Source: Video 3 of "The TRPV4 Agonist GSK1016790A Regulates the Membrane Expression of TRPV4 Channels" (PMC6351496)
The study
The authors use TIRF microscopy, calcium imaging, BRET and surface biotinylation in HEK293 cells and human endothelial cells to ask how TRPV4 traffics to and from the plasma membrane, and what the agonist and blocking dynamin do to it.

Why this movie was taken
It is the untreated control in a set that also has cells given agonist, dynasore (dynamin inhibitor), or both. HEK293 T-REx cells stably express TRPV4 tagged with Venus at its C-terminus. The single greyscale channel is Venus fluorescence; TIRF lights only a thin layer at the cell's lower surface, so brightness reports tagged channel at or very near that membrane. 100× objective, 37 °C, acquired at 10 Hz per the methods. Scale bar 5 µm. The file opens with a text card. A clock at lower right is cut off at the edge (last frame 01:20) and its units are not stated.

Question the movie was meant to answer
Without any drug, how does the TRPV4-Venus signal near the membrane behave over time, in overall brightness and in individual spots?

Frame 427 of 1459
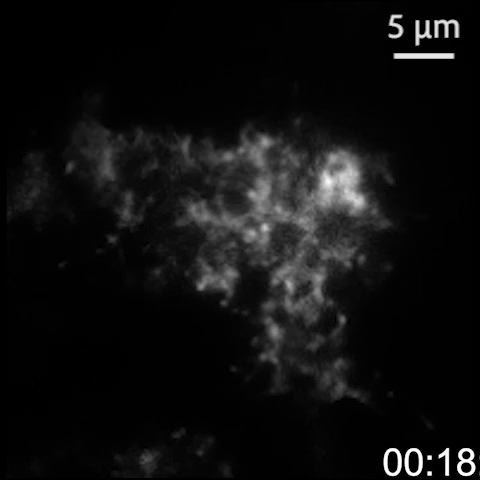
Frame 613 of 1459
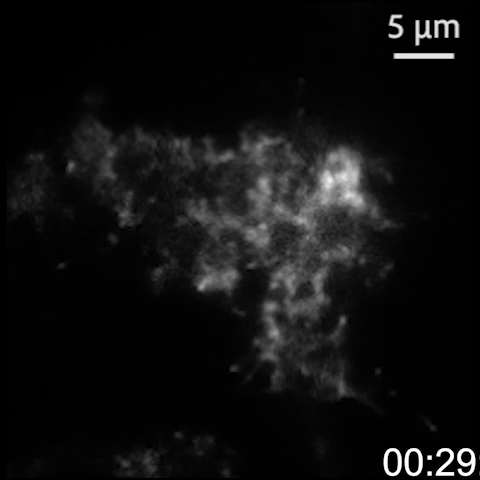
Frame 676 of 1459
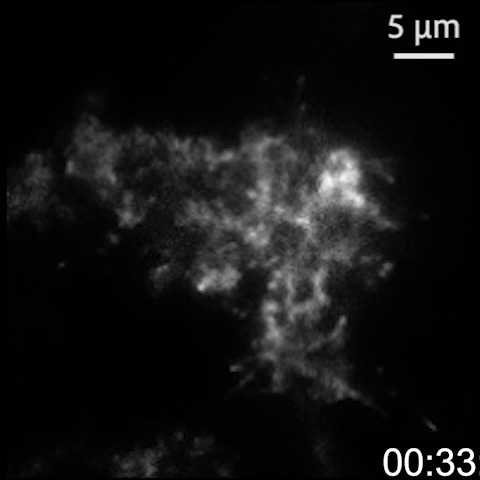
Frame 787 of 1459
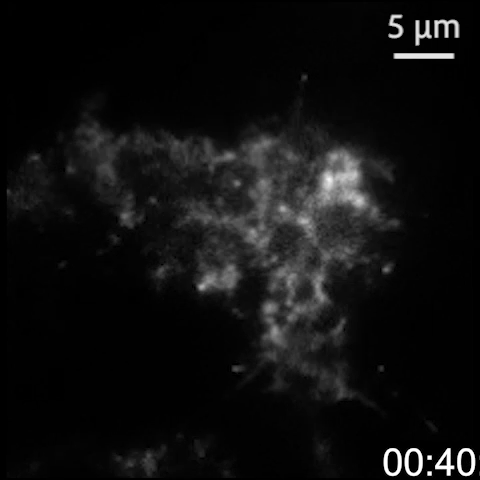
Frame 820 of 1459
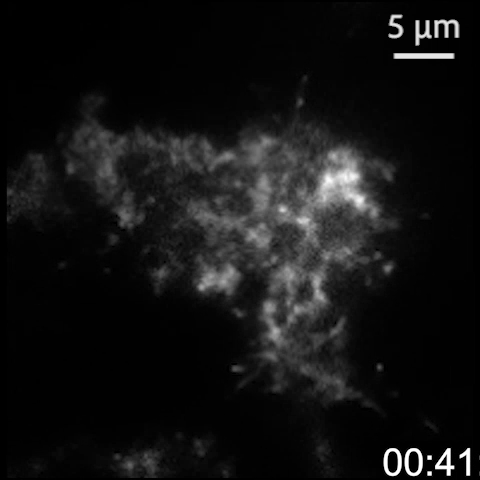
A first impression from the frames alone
Mid-cell loses its TRPV4-Venus pattern as well as its brightness, while detail elsewhere stays sharp. Seen: early mid-cell has distinct patches and strands, including a strong upright patch above the main junction. By about frames 1250-1459 that area is a fairly even grain, while the narrower lobe, the free-edge patch and the corner of the cleft-side patch keep crisp structure in the same frames. Inference: simple proportional bleaching should dim bright and dim areas by the same fraction and so keep relative contrast, and general defocus should blur the lobe too. Flattening confined to mid-cell would therefore fit dispersal of channel-rich structures, their movement inward, or lifting of the central membrane. Bleaching over a deeper haze that does not bleach could still mimic this, so it narrows the options without settling them.

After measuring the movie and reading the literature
Mid-cell flattening is real, modest and not unique
In this one untreated cell the middle dims more than the rest and its bright patches even out, but the left arm and, for fine detail, the supposedly sharp lobe lose contrast too, so this is not a loss of pattern confined to mid-cell.

What cannot be tested comes first. Deciding why this cell changes needs fixed cells under the same light, raw intensities and a membrane dye. None is available, so cause is open, and everything rests on one cell.

The first reader saw mid-cell turn from patches to even grain while the lobe and edge patches stayed crisp. Part of this is real. Mid-cell's displayed mean falls to 0.62 and its SD/mean to 0.78. Patches of roughly micrometre size even out most: mid core keeps 0.65-0.81 of its patch-scale contrast and the strong upright patch 0.56-0.67. Free-edge and cleft-side patches keep fine contrast.

The word 'confined' fails. The left arm flattens as much or more. In local tiles, fine contrast drops by over 10% in 22 of 36 mid-cell tiles, 20 of 29 lobe tiles and 16 of 22 left-arm tiles; comparing mid-cell with lobe directly gives 1.11 [0.94,1.29] for fine contrast and 0.98 [0.84,1.14] for SD/mean. The lobe also forgets its starting pattern more, 0.58 against 0.71. One measure goes the other way: Fourier amplitude at the coarsest two bands falls in mid-cell (0.67, 0.78) but not clearly in the lobe (1.09, 0.97), so some mid-cell excess at patch scale may be genuine.

The grain has a simple source. Dimming early mid-cell frames and adding matched noise gives single-frame fine contrast 0.238; real late frames give 0.231. Meanwhile the lobe brightens on screen to 1.39. The peak cell pixel stays at 220-255 and regions flicker together, which fits frame-by-frame rescaling (inference), since the paper's trace halves.

Proportional bleaching alone is rejected, because contrast would then stay at 1.00. Defocus is unlikely, since coarse detail goes before fine and other patches stay sharp. My best account is modest evening-out across much of the cell by turnover and bleaching (65%), exaggerated in mid-cell by the display. Mid-cell dispersal remains possible (20%).

No contrast loss confined to mid-cell appeared in 0 of 4 other TIRF movies, a weak test with differing treatments and hand-drawn regions; under agonist all 3 regions flattened.

Figure 5A shows this very cell with mid-cell patches fading by 60 s and plots its decline; text and legend report intensity only. Uneven bleaching within single cells is known for other membrane probes. What is left as new is a set of regional numbers from one cell, so interest is low.

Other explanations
1. Dispersal or departure of channel-rich patches chiefly in mid-cell (about 20%). For: patch-scale loss above, upright patch SD/mean 0.66 [0.49,0.89], mid core about 0.6 and lobe about 1.6 relative to the cleft patch. Against: left arm flattens as much while its displayed mean rises to 1.27; upright/lobe ratio 0.84 [0.59,1.19] includes 1. Dispersal, vesicle exit and reshaping of internal membrane near the glass cannot be separated.

2. Lifting of the central membrane (about 5-10%). For: broad dimming over the body, coarse loss. Against: averaged mid-cell images still show the same dark hole and rim (by eye); finest-band contrast is kept (0.90-1.00); adjacent areas hold their displayed mean (dark right 0.99, edge patch 1.03). Untested without a membrane dye.

3. Bleaching over haze that does not bleach (about 5% as main cause). For: positive late-on-early intercepts and loss of contrast. Against: intercepts are also positive in lobe (20), edge patch (18) and left arm (11) against mid 17, and haze lowers all scales alike (0.70), whereas mid-cell loss depends on scale. It may contribute.

4. Global defocus or drift. Against: cleft and edge patches keep contrast, drift at most 1.2 px. Blur removes fine detail first; mid-cell loses coarse detail first.

5. Uneven illumination. Distance from field centre explains R2 0.31 of tile dimming, starting brightness 0.53, both 0.57; brightness includes regression to the mean.

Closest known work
Nearest: PMC6351496 (source, opened). Same cell; reports and plots the whole-cell decline, and its panel shows mid-cell patches fading. Left as new: only the regional contrast numbers.
PMC5698423 (opened at matching passages): same group's HEK293 TRPV4-Venus TIRF; intensity rises after integrin activation; no contrast loss described there.
PMC6271172 (opened at matching passages): pixel-wise bleach fits; cites uneven bleaching of membrane probes within single cells, so regional dimming need not be trafficking. Different probes, not TRPV4.
PMC9030060 (opened at matching passages): agonist-driven exocytosis, confocal; no match.
PMC4285862 (opened at matching passages): TIRF guide, basis for the lifting rival.
PMC6706155 (not opened, abstract only): photoconversion TIRF to isolate endocytosis.

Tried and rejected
My first version said mid-cell fine contrast was essentially unchanged (0.93 [0.85,1.03]) and called the finding an artefact. Local tiles and other weightings give 0.81-0.94, and patch-scale measures give clear loss, so both statements are withdrawn. The Fourier test of a check used an unweighted mean; repaired in a check it still shows coarse mid-cell loss. The whole-frame maximum in a check was overlay text; replaced by a cell-only crop. Repeated frames removed. The edge patch is too small for the coarsest Fourier band (0.08, ignored).

